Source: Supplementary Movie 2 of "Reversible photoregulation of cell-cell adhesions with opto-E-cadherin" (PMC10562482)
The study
The authors build opto-E-cadherin, human E-cadherin (a calcium-dependent cell-cell adhesion protein) with a plant light-sensing domain, AsLOV2, inserted next to a calcium-binding site. It is designed so that blue light should disturb calcium binding. They express it in MDA-MB-231 human breast cancer cells, which have only weak cell-cell adhesions of their own, and test what light does to the cells.

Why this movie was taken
It is the blue-light condition of a wound healing assay; a companion movie shows the dark condition. A confluent layer grown overnight in the dark was scratched with a pipette tip, washed, given fresh medium with 0.5 µM FAD (cofactor supplement) and equilibrated for 1 h under blue light before filming. Single panel, bright field, greyscale; no fluorescent marker is shown, although the protein carries a GFP tag. The cell-free band across the middle at the start is the wound. One frame every 10 min for 16 h (clock 0 to 960 min). Scale bar 100 µm.

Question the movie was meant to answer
How do the cells at the wound edges move into the open space under blue light, and what happens to the shape of the edges?

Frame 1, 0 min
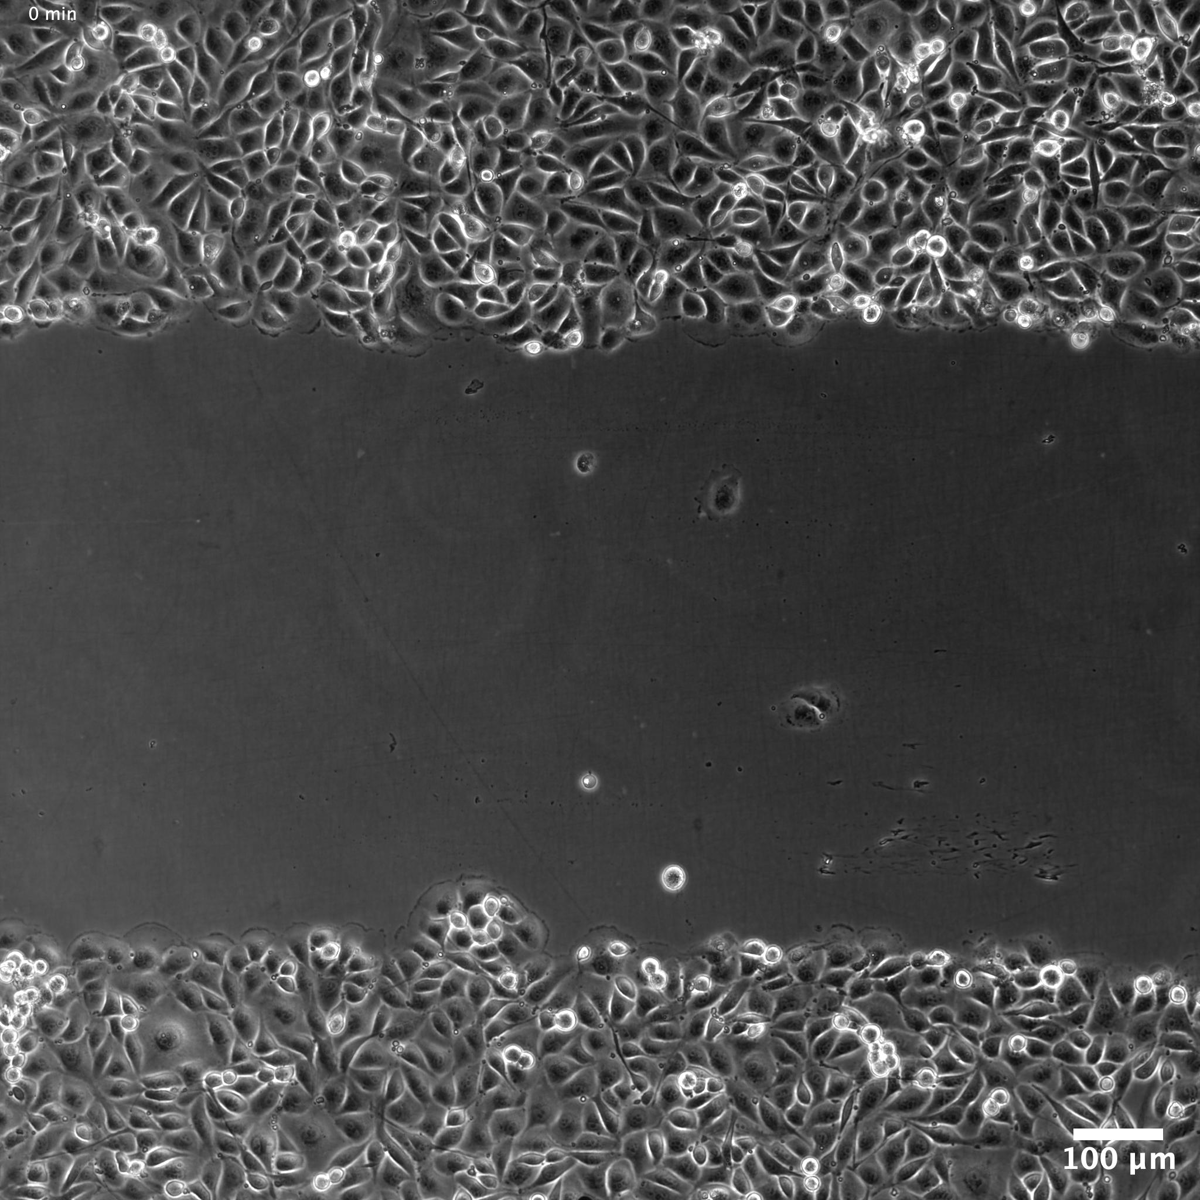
The two sheets facing each other are MDA-MB-231 breast cancer cells, which barely adhere to one another unless given a cadherin. Here they carry opto-E-cadherin. E-cadherins on neighbouring cells normally bind through ectodomains held rigid by calcium, while their tails link through catenins to actin, so a pulling leader cell drags its followers and an epithelial edge advances as a unit. The engineered AsLOV2 domain should disturb calcium binding in blue light, so the experiment asks whether cells weakened in this way still advance as a sheet or leave it one by one. The protein itself is not visible here; contrast comes from cell thickness and edges, so adhesion must be judged from behaviour.

About an hour into illumination, both sheets are still densely packed, and their margins are fairly straight across a gap of nearly 700 µm. The edge cells have already begun to respond to free space, spreading thin, fan-shaped lamellipodia onto the bare substrate, most broadly around a bulging cluster on the lower margin. Almost no cells have left; the few in the gap are probably scratch survivors. Close packing alone cannot show that junctions are intact, since crowding also holds cells together. Bright round cells are mitotic, dying or loosely attached.

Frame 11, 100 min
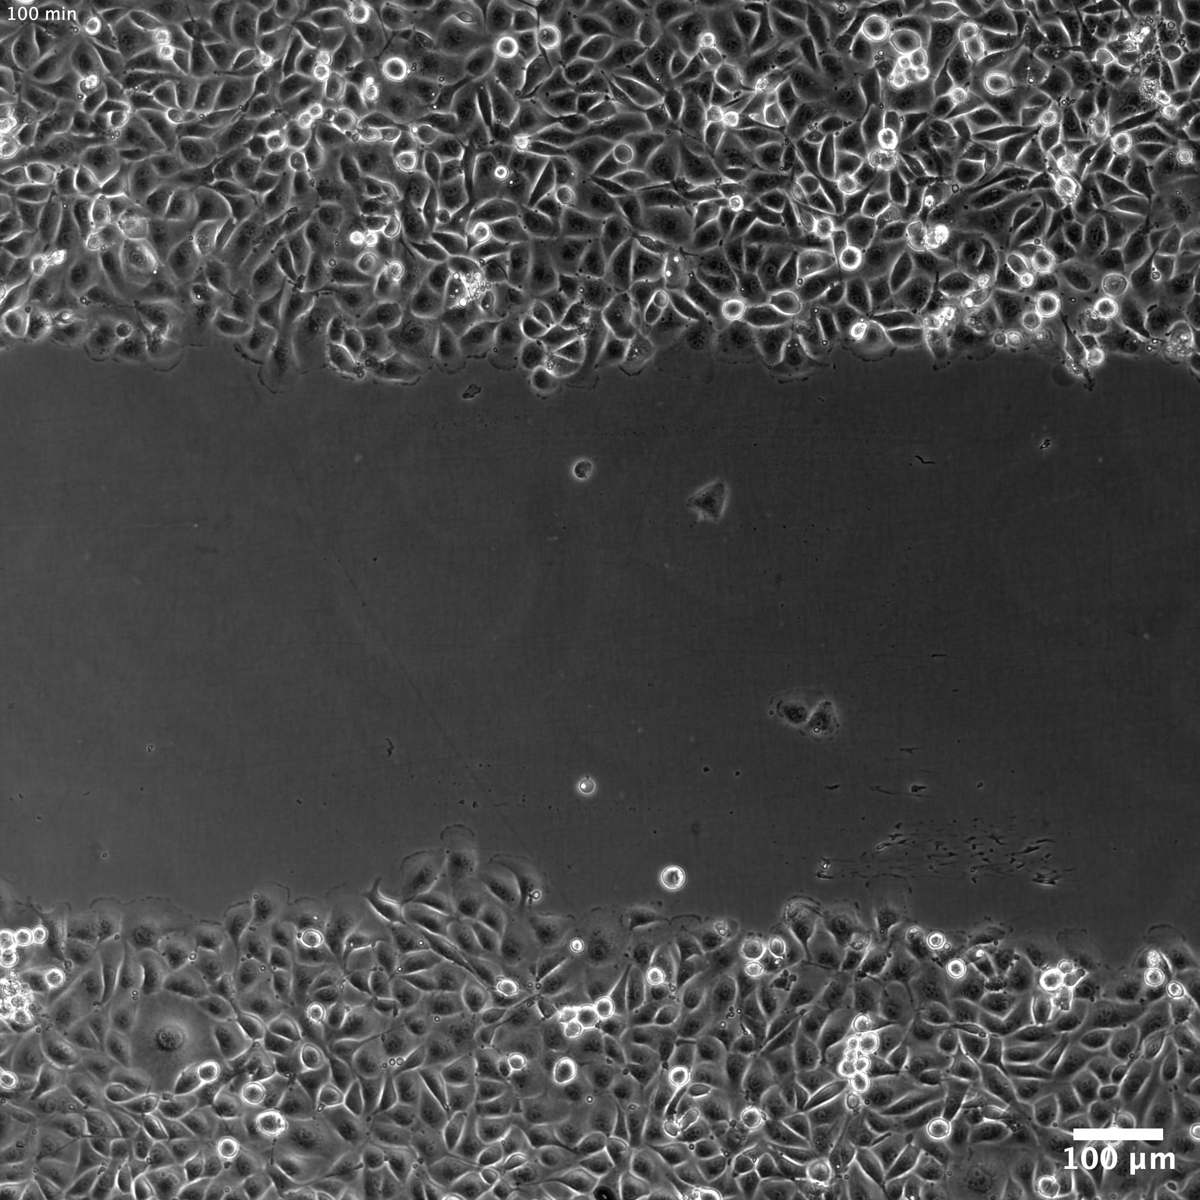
The edge cells have moved from spreading to crawling, and both sheets now advance by roughly 20 to 40 µm while staying almost continuous. Actin-driven lamellipodia probably supply the traction, with cells behind filling in; division is unlikely to account for so rapid an advance.

The lower bulge leads. Its rounded, piled-up cells flatten onto the substrate and fan out as distinct cells, each with its own lamellipodium, extending the tip by about 60 µm. One narrow, pointed cell at its flank projects away from its neighbours. Elsewhere the margins become finely scalloped as single cells edge past those beside them, which would fit weak lateral coupling under blue light. Still, no clear breakaway is visible, and cohesive sheets also form leaders, so this is not yet evidence of failed junctions.

In the gap, the lone cell changes shape with little net travel, and the pair spreads but stays together, so free space alone has not made these cells migrate far.

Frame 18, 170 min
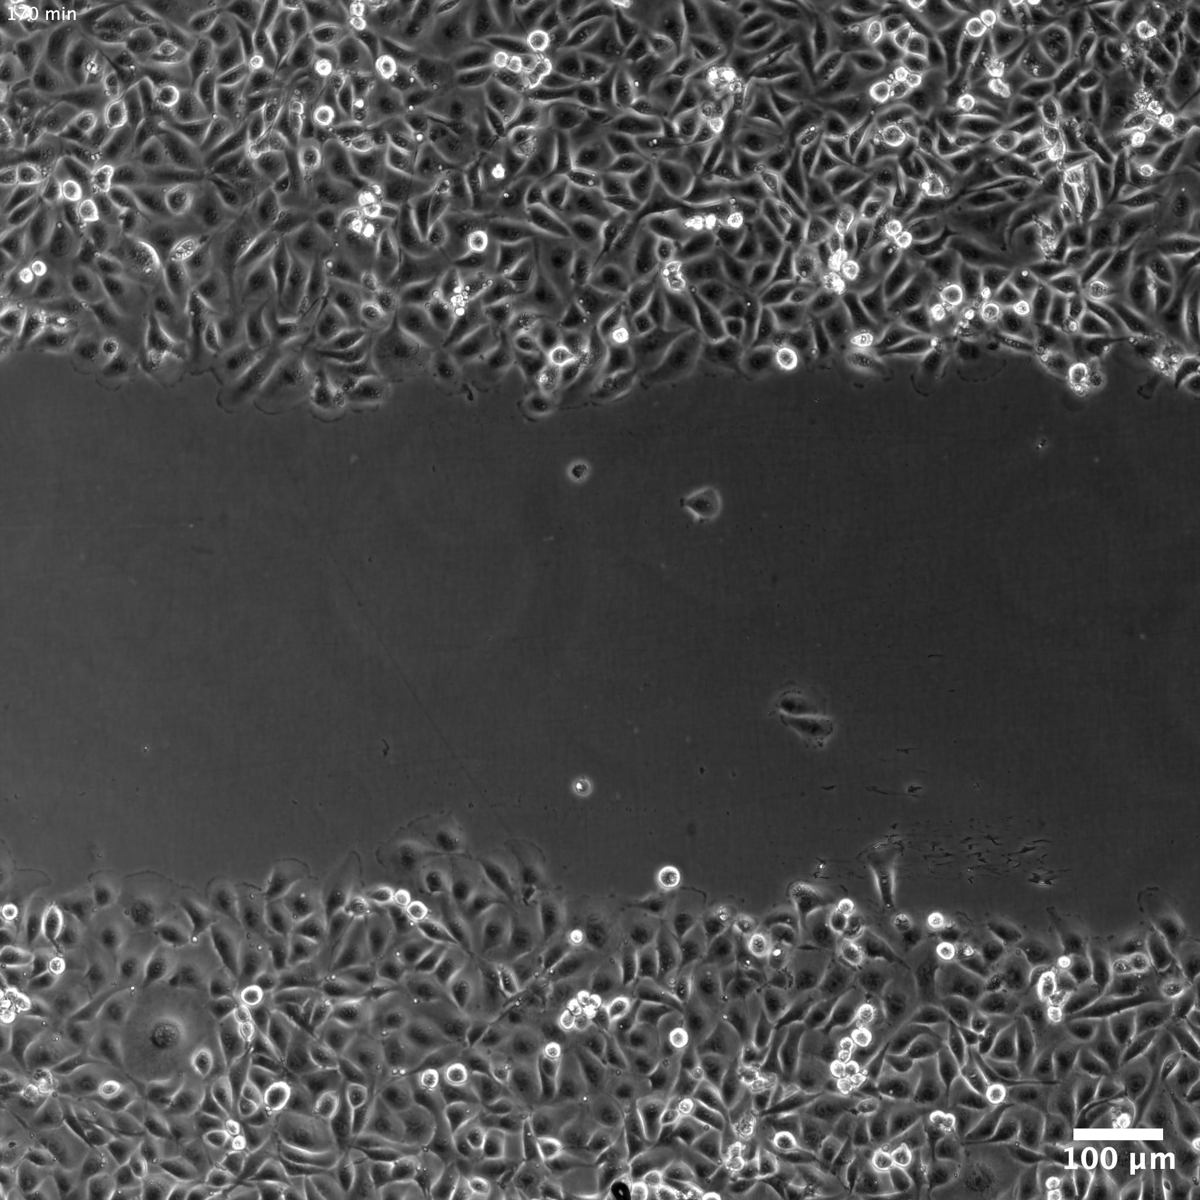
Both sheets keep crawling as nearly continuous fronts, but cells along each margin advance unequally. In the upper sheet, a group left of centre elongates obliquely toward the gap and gains roughly 30 µm, while the margin to its right moves less. The lower bulge, the earlier leader, gains only 10 to 15 µm at its tip as neighbours catch up, so its lead probably came partly from piled-up cells spreading out rather than from lasting leadership.

A clearer leader emerges farther along the lower margin: one cell stretches about 50 µm beyond its neighbours, with a broad lamellipodium in front and a narrow body still reaching back to the sheet. Its neighbours do not move out with it, which fits weak coupling, though it has not detached.

The pointed cell beside the bulge stops projecting because it divides. It rounds up at about 110 min, pinches in two near 140 min with blebbing, and by the end one daughter is already flattening beside the other. A neighbour rounds up next to them, so the bright pair left there is one daughter and that neighbour. Division can therefore interrupt crawling at the edge for about an hour.

The two cells in the gap realign side by side but stay in contact.

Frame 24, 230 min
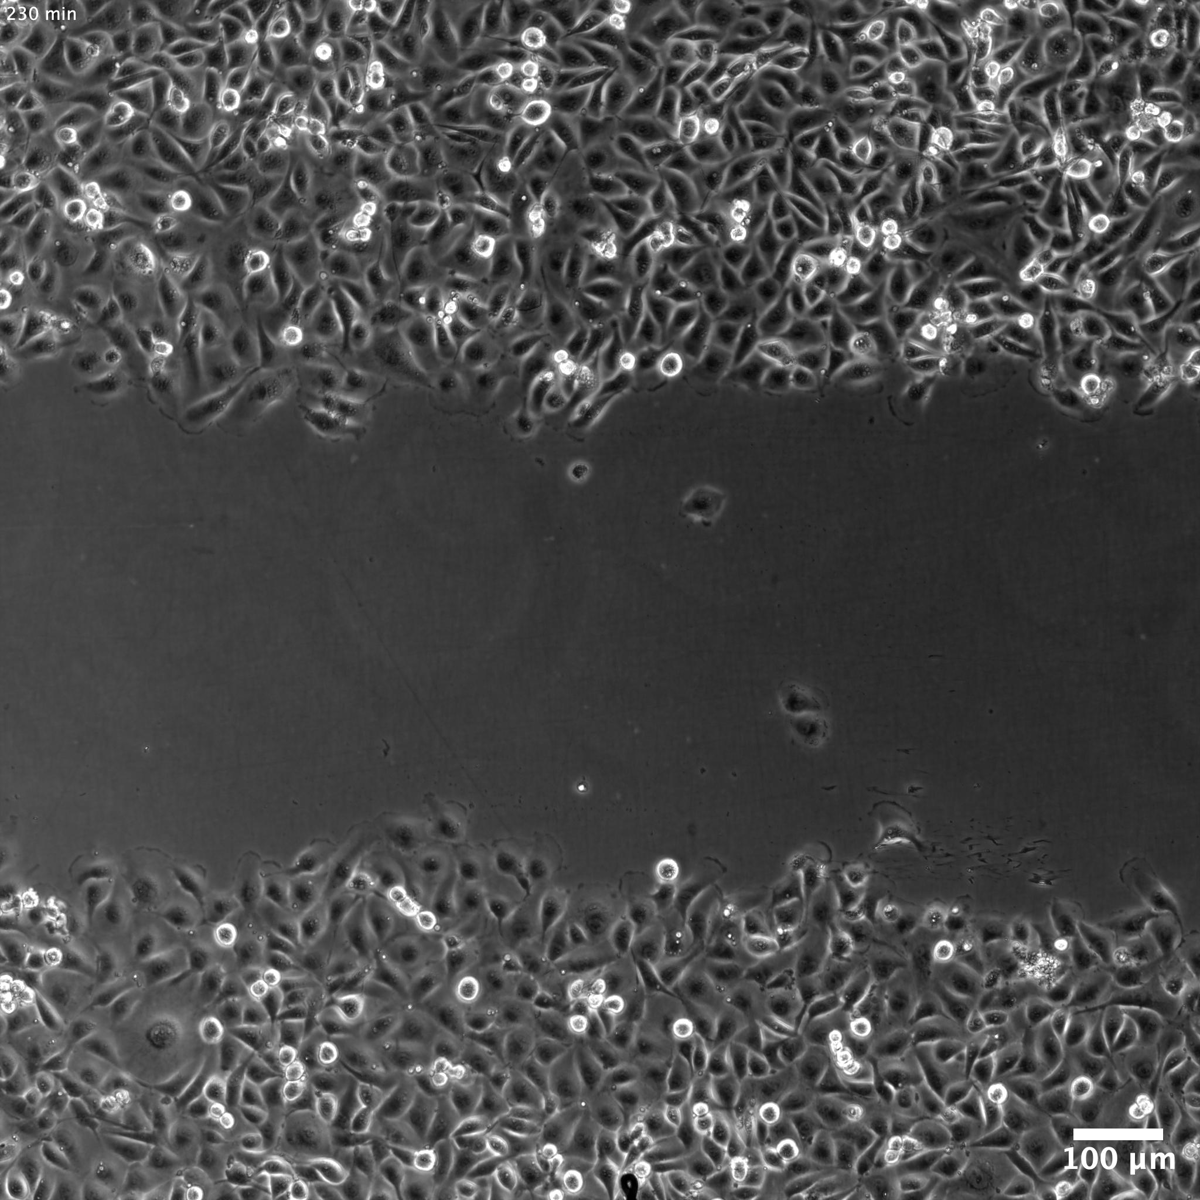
The lower sheet now loses its first clear single cell. The leader that had been stretched back to the margin lets go late in this hour, and it sits with a crescent-shaped lamellipodium in front and roughly 40 to 50 µm of bare substrate behind. Its traction, with rear contraction, probably exceeded what its remaining contacts could hold, and no neighbour was drawn out with it. That fits E-cadherin weakened by light, although one escape among many edge cells is modest evidence without the dark comparison.

Elsewhere the fronts stay continuous but roughen. The bulge tip gains about 20 to 25 µm, another elongated cell pushes out farther along the lower margin, and oblique cells protrude from the upper edge.

A rounded cell at the upper margin divides, and its daughters flatten back within the hour. Beside the bulge, the second daughter of the cell that divided earlier stays round while its sister has spread, and a third cell rounds up next to it and the first rounded neighbour, making a row of three; the middle one starts to bleb at the end, perhaps as it divides. The two gap cells become rounder but remain touching.

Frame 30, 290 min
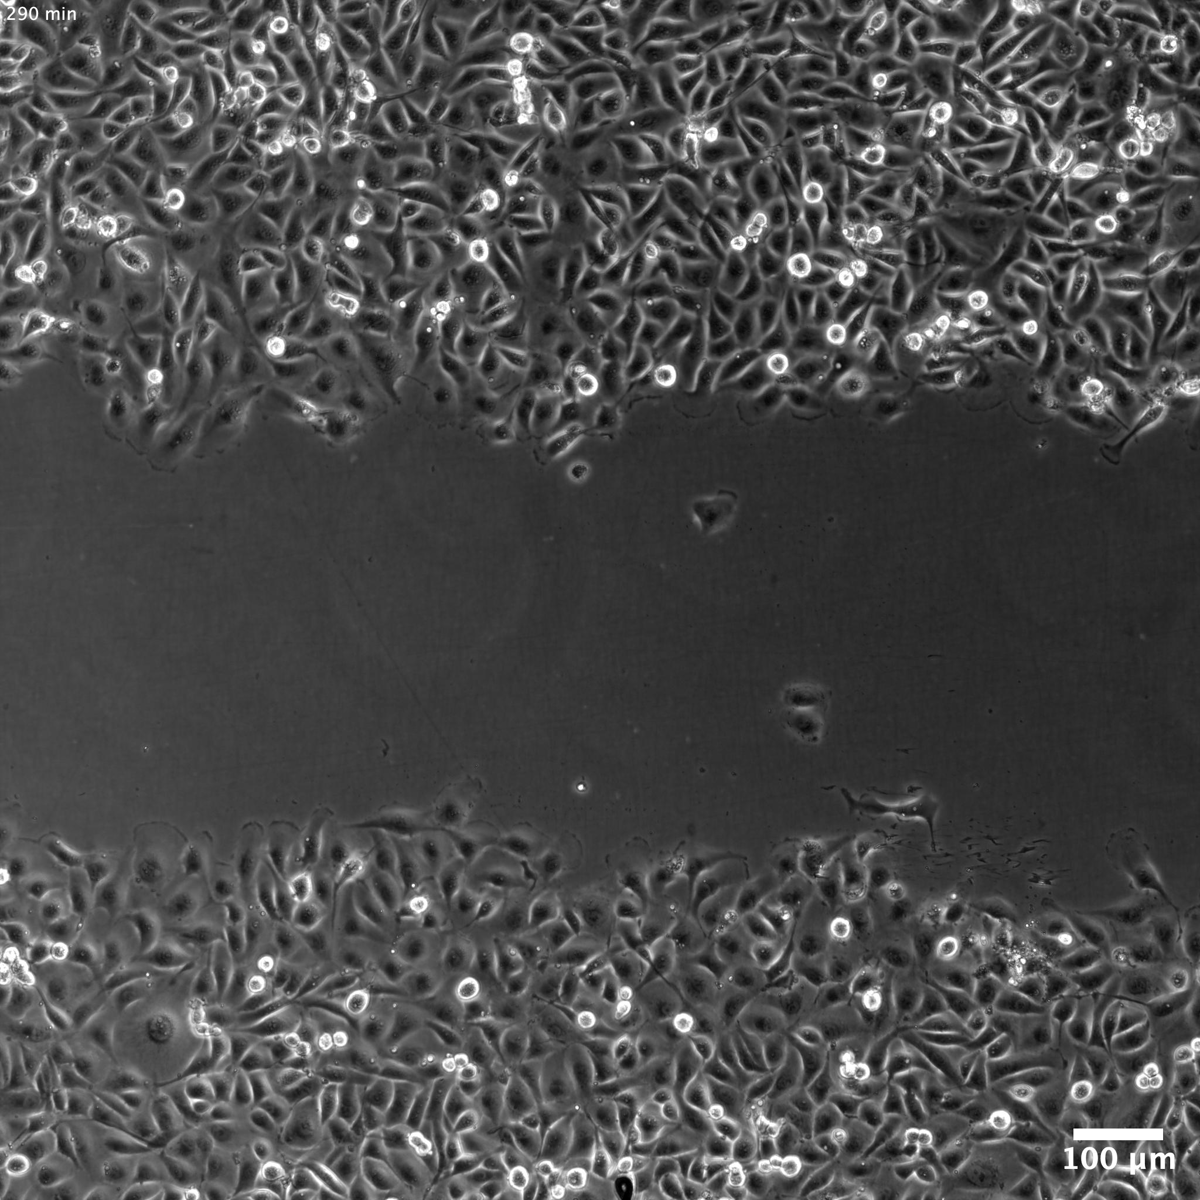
Edge cells now behave less alike, although most still advance as continuous fronts, with many sections gaining about 20 to 35 µm. At the right of the upper margin, one cell extends progressively through the hour, ending with a broad lamellipodium on a thin neck and its front roughly 50 µm farther out. Its body still reaches the sheet, but its neighbours are not drawn out with it. This is the shape the earlier escapee took before release and probably reflects the same weak coupling.

That escapee stays separate and moves about 25 to 30 µm farther out, then stretches to about 100 µm, largely parallel to the wound. With no sheet behind it to set its polarity, it probably pulls in several directions at once, trading forward progress for spreading.

The oblique group in the upper sheet advances together as a broad lobe, while the margin beside it lags. Local cooperation therefore persists, whether through residual adhesion or crowding. The lower bulge gains only modestly as its flank catches up. The gap pair stays touching.

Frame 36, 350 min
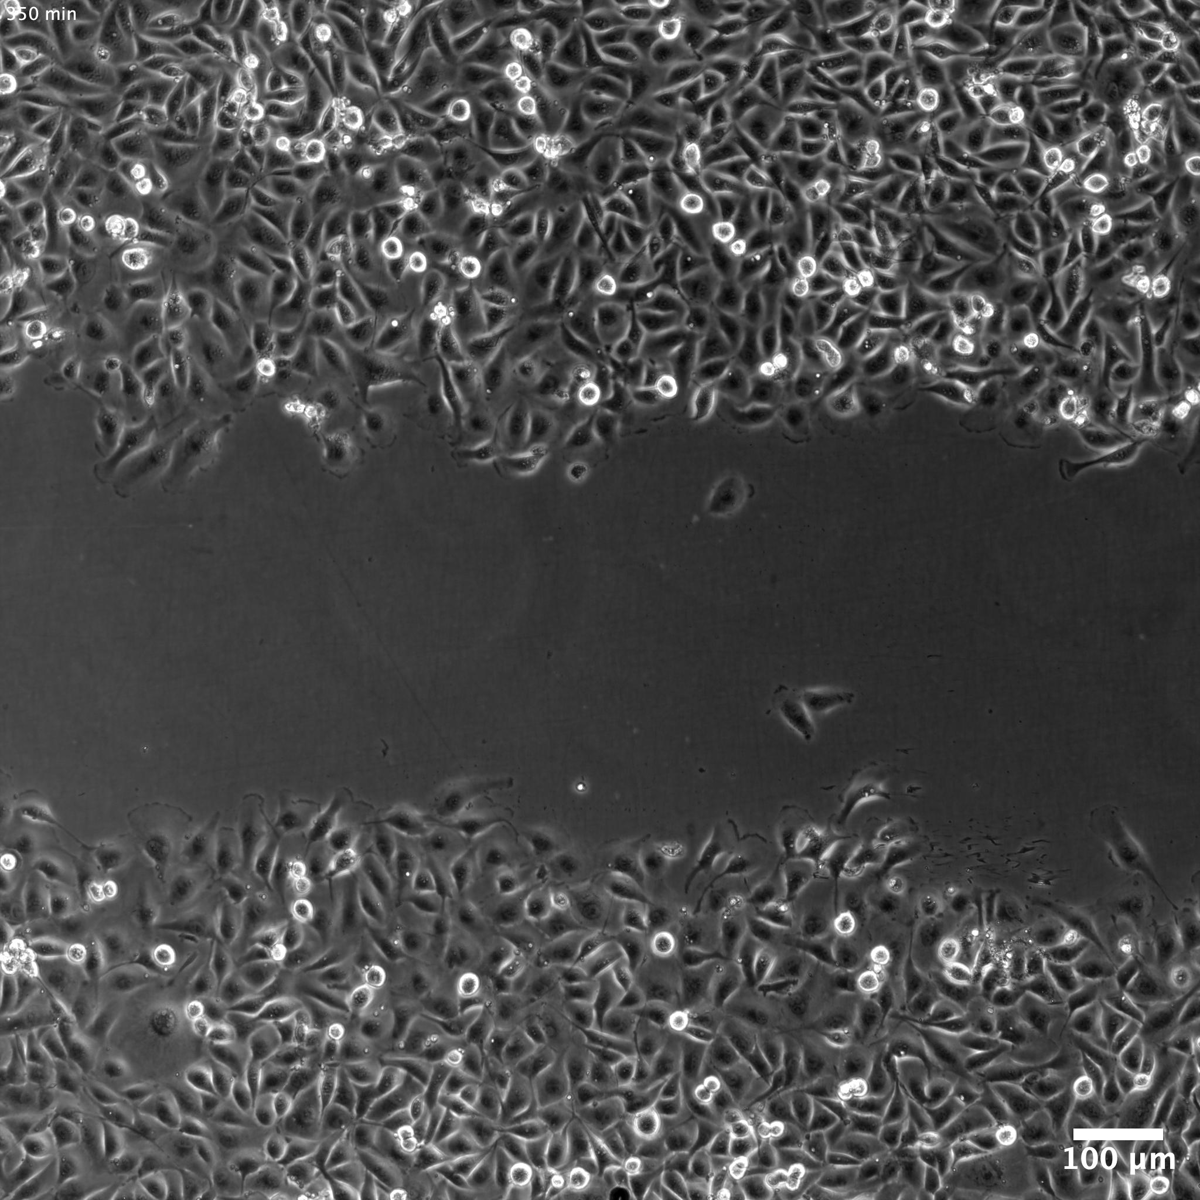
Several leading cells now steer sideways or rejoin the front instead of heading straight across the gap, so forward pull becomes less consistent even though the fronts keep creeping in. The earlier escapee retracts its long arm mid-interval, shortens and swings round, while the lower margin advances beneath it. By the end its rear appears to touch the sheet again, so its release was temporary; this contact does not prove renewed adhesion.

The thin-necked leader on the upper margin moves about 50 µm without letting go, mostly along the edge, and its neighbours do not follow. At the lower bulge, the tip cell likewise elongates along the wound with little gain. Weak coupling probably leaves each cell's polarity less constrained by its neighbours.

Near the right end of the lower margin, another cell pushes about 25 µm farther out, trailing a long, thin tail to the sheet. The upper-left lobe also advances, with its cells increasingly splayed. The gap pair elongates into a V, suggesting independent polarisation, though the cells remain close.

